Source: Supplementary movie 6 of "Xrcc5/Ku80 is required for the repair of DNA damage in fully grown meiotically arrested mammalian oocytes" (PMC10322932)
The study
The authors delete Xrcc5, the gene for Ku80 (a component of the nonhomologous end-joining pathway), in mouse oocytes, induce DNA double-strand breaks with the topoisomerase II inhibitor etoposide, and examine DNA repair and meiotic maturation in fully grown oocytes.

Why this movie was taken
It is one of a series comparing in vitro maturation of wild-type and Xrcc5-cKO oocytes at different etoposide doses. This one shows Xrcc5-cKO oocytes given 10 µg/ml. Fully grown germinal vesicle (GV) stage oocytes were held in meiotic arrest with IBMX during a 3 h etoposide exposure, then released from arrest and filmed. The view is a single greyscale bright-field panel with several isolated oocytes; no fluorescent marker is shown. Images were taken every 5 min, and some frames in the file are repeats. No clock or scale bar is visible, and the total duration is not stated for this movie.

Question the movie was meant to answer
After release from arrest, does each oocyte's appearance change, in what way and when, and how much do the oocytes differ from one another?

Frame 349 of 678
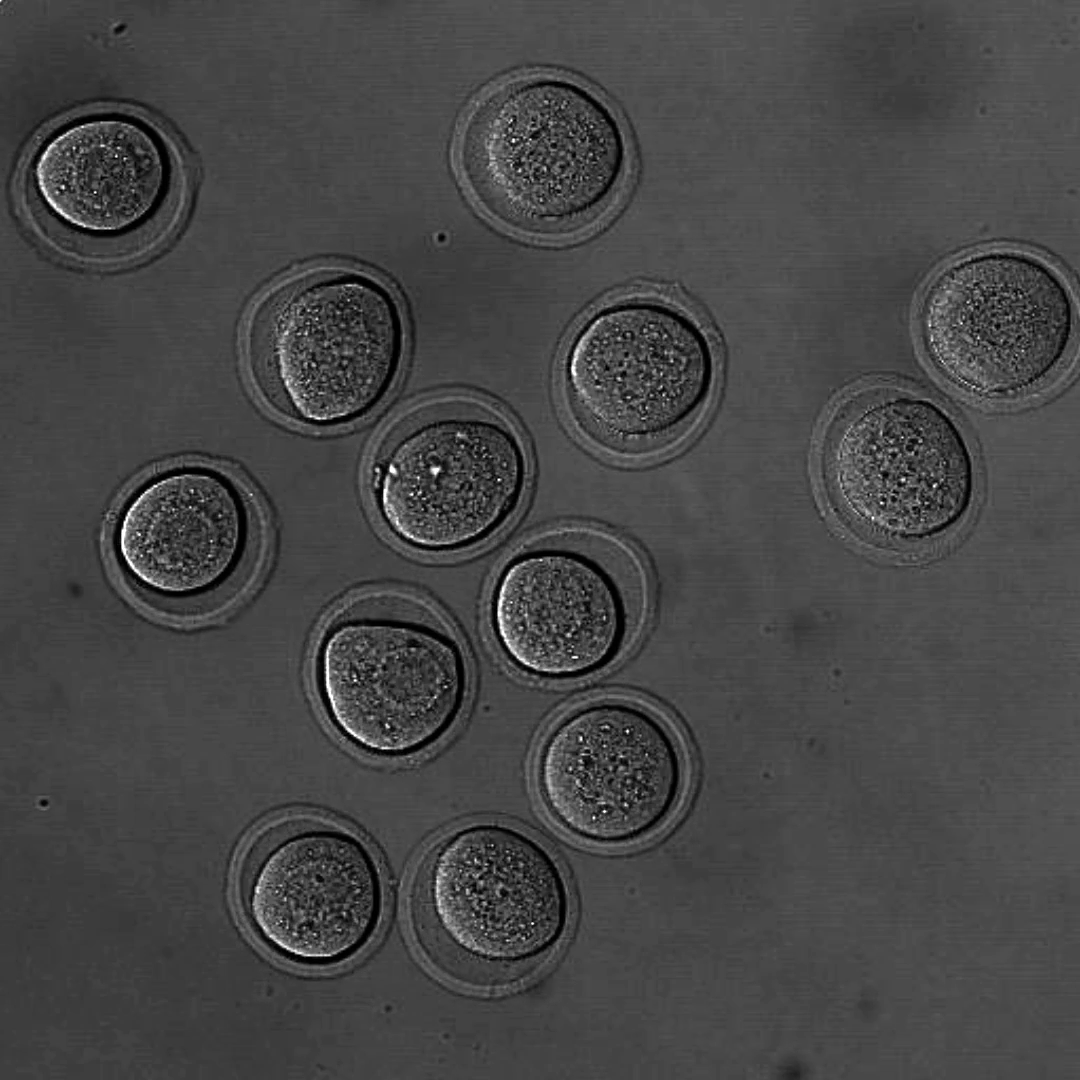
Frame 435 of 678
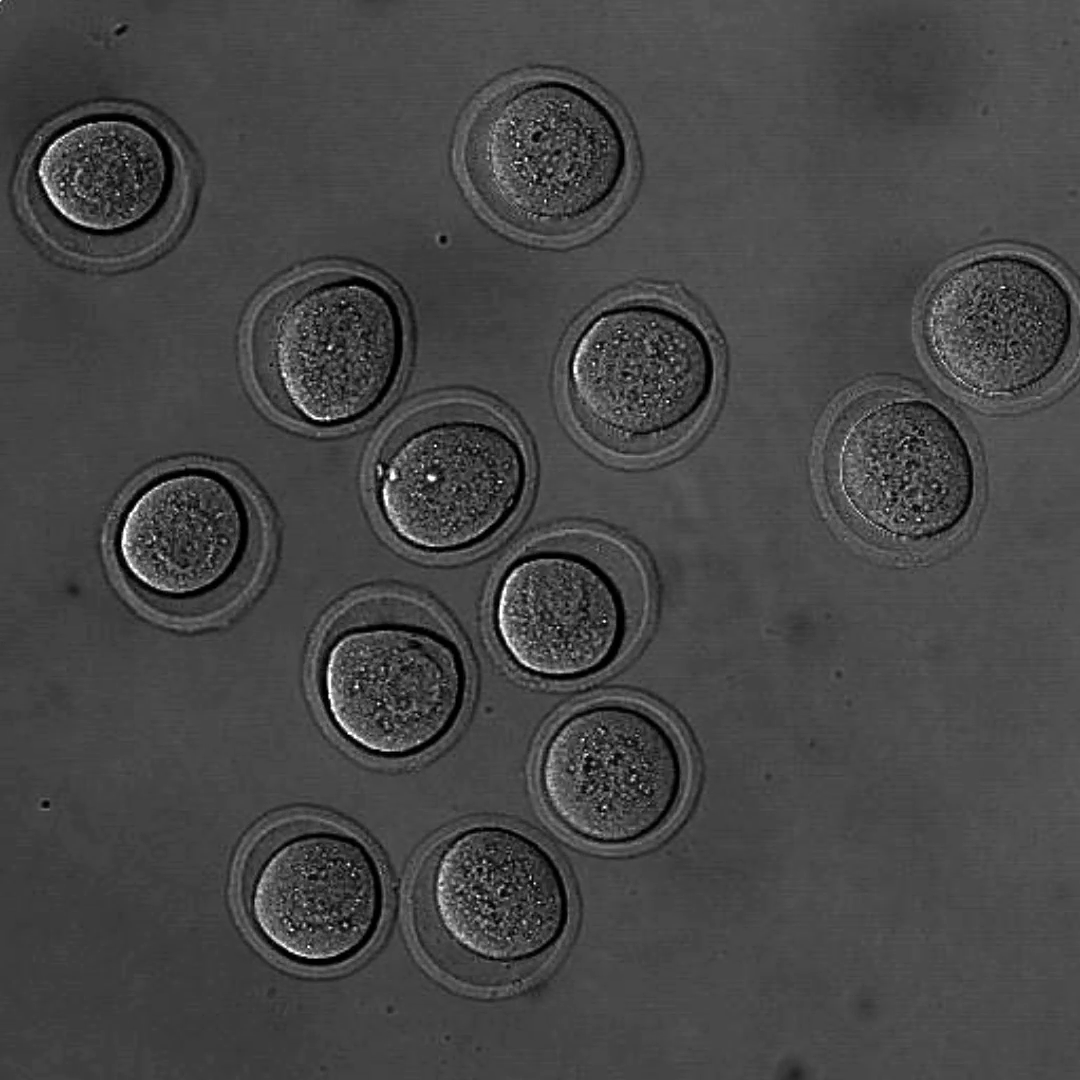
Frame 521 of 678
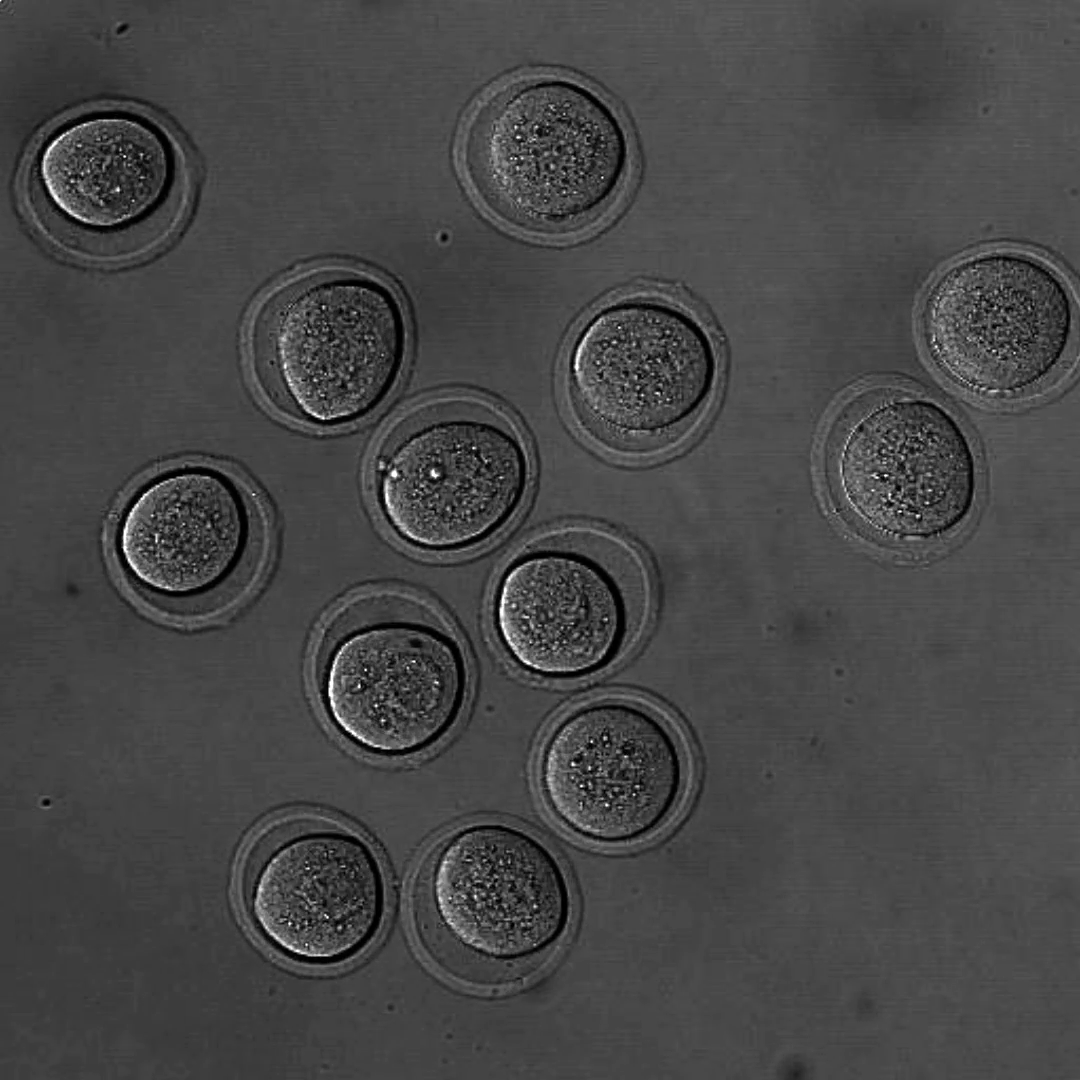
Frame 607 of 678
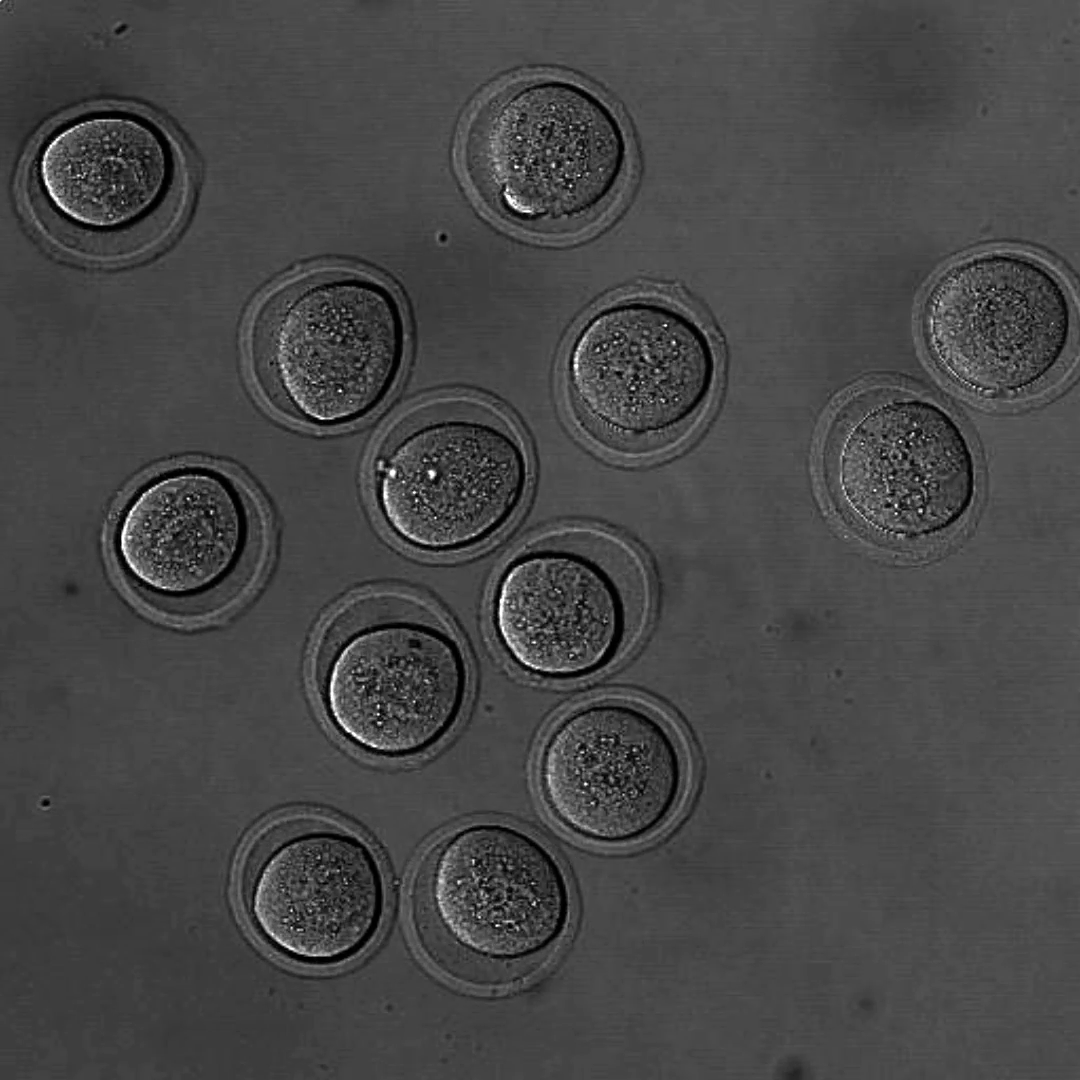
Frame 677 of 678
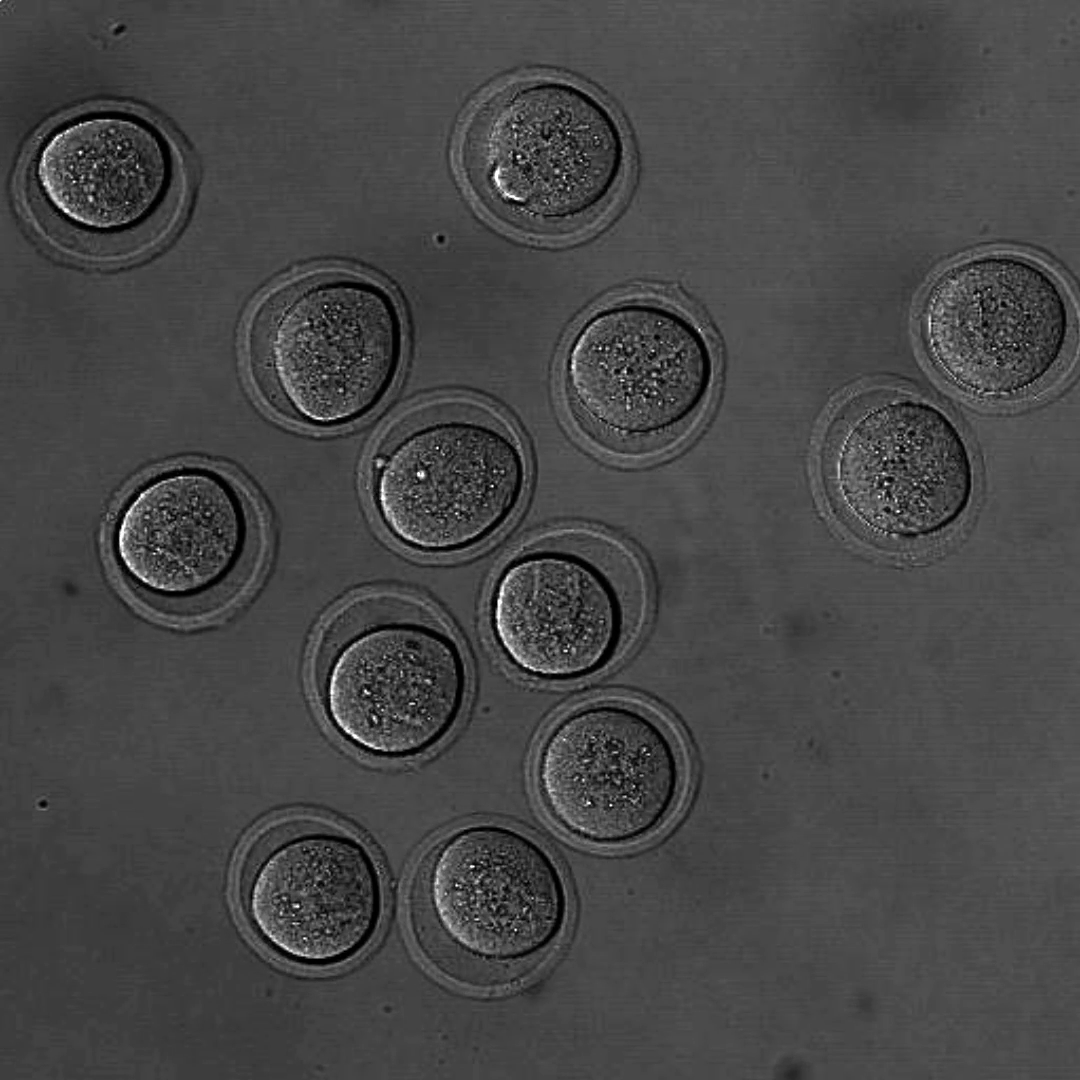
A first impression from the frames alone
The only probable polar body is a flat, bright, granule-poor cap that never projects fully. Seen: a bright crescent is present at the edge of this oocyte by frame 580 but not clearly at frame 561. It becomes a notched cap by about frame 607 and persists to the end, staying flush with the cell rather than standing out under the zona. Its interior looks smoother and brighter than the granular cytoplasm. Known: a first polar body normally rounds up and projects, and carries some cytoplasm. Inference: this could be a genuine but incompletely pinched polar body, as expected if broken or bridged chromosomes obstruct cytokinesis. It could also be a stable organelle-free cortical bleb over a cortical spindle, formed without anaphase. In the second case all thirteen cells would be blocked. The oblique-looking edge contrast would exaggerate brightness on this side.

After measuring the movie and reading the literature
One damaged egg makes a late, shallow bulge
In a dish of 13 DNA-damaged mouse eggs lacking Ku80, one egg pushed out a shallow bulge at the time healthy eggs shed their first polar body, but the bulge was still not clearly separate when filming ended two hours later.

What cannot be tested comes first: the movie has no DNA or tubulin marker and ends about two hours after the event, so division, bridges and any role of Ku80 are unproven.

A fully grown mouse oocyte with broken DNA usually stalls in metaphase I because the spindle checkpoint stays on. Here 12 of 13 Ku80-null oocytes given 10 µg/ml etoposide form no cap; the top one does.

The event is real. Rim brightness rises 73 grey levels in one sector of that oocyte against at most about 10 in the others, and its zona stays still. The screen finds 15 of 16 control polar bodies above 12 levels but misses a face-on one, so the other 12 were also checked by eye. At 5 min per distinct image the cap begins at about 11.1 h and remains at about 13.2 h. It is not flush: its edge moves outward by about 8-10 px on the kymograph, up to 16 px by threshold, on a 65 px radius. Nor is it static: it shifts along the cortex and loses projection at the end. Only its edge is bright; a bright, granule-poor interior is not supported.

Controls cut both ways. Untreated polar bodies appear in the same window, and a face-on one begins with the same crescent, which favours a true extrusion attempt. But all 16 polar bodies among 22 untreated oocytes have their own outline at the end; this cap has at most a faint one. That count favours incomplete separation, while poor focus here and oblique wild-type domes overlapping the oocyte prevent a firm conclusion. No similar cap appears in 48 oocytes from three other etoposide movies, although one wild-type oocyte at the same dose flattens beside a tiny body.

My reading is a late or incomplete first polar body in one checkpoint escapee, about 70% likely for the attempt. A protrusion without anaphase is about 20%.

The paper says treated oocytes almost all fail to reach MII and shows no bar for Ku80-null oocytes at 5 or 10 µg/ml, citing these movies. Fig 2 shows that damage persists in these oocytes. The cap is not mentioned. Escape is known: the block is dose dependent, fewer than 20% extrude even at 100 µg/ml, and denuded oocytes at 10 µg/ml can extrude normally. What is left as new is one ambiguous example, useful mainly as a caution about the missing bar.

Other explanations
1) Cortical protrusion over a cortical spindle without anaphase (about 20%). For: shallow, unpinched, shifts and loses projection; the paper plots no MII bar for cKO at 10 µg/ml. Against: abrupt onset in the normal extrusion window; none of the other 12 in this dish and 0 of 48 treated oocytes elsewhere shows one. That count also means escape is rare.
2) Damage bleb or early fragmentation (about 8%). For: the paper reports fragmentation in Ku80-null oocytes. Against: reported only at 100 µg/ml from about 4 h, with normal morphology at 10 µg/ml; here one bulge at about 11 h.
3) Focus, drift or edge-contrast artefact (about 2%). For: poor focus at that rim; directional contrast. Against: stable zona, outward displacement, 12 quiet neighbours. Contrast does exaggerate brightness.

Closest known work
Nearest: PMC4659839 (Collins 2015; passages read). Same: DNA damage gives a dose-dependent, not absolute, block to polar body extrusion, with DNA fragments on normal-looking spindles, so low-dose escapees are expected. Differs: no Ku80 loss; no shallow cap in the passages read. Left as new: one unlabelled example of a shallow, unseparated cap in a Ku80-null oocyte.
PMC4667640 (2015; passages read): fewer than 20% extrude after 100 µg/ml etoposide for 1 h.
PMC13490734 (2026; passages read): denuded oocytes at 10 µg/ml for 2 h extrude at normal levels.
PMC5665484 (2017; passages read): damage-induced SAC arrest.
PMC6168559 (2018; passages read): protrusion appears with anaphase and enlarges as it progresses.
PMC3878103 (2013; passages read): MKlp2 inhibition leaves oocytes at anaphase/telophase I with cytokinesis incomplete; similar outcome, another cause.
PMC3179692 (abstract only): cap protrusion in second polar body formation.

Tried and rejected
Sector-brightness screen for further caps in this dish: none, but the screen misses a face-on control polar body, so end frames were also checked by eye. Same screen elsewhere: treated oocytes score 2-28, overlapping dim oblique control bodies (13-27), so counts in those movies rest on end-frame galleries. Drift and saturation rejected. Granule-poor interior: not supported by texture or mean grey level. Failed pinching as a firm conclusion: not kept, because oblique controls overlap the oocyte. Literature searches gave no report of this cap in Ku80-null or etoposide-treated oocytes.

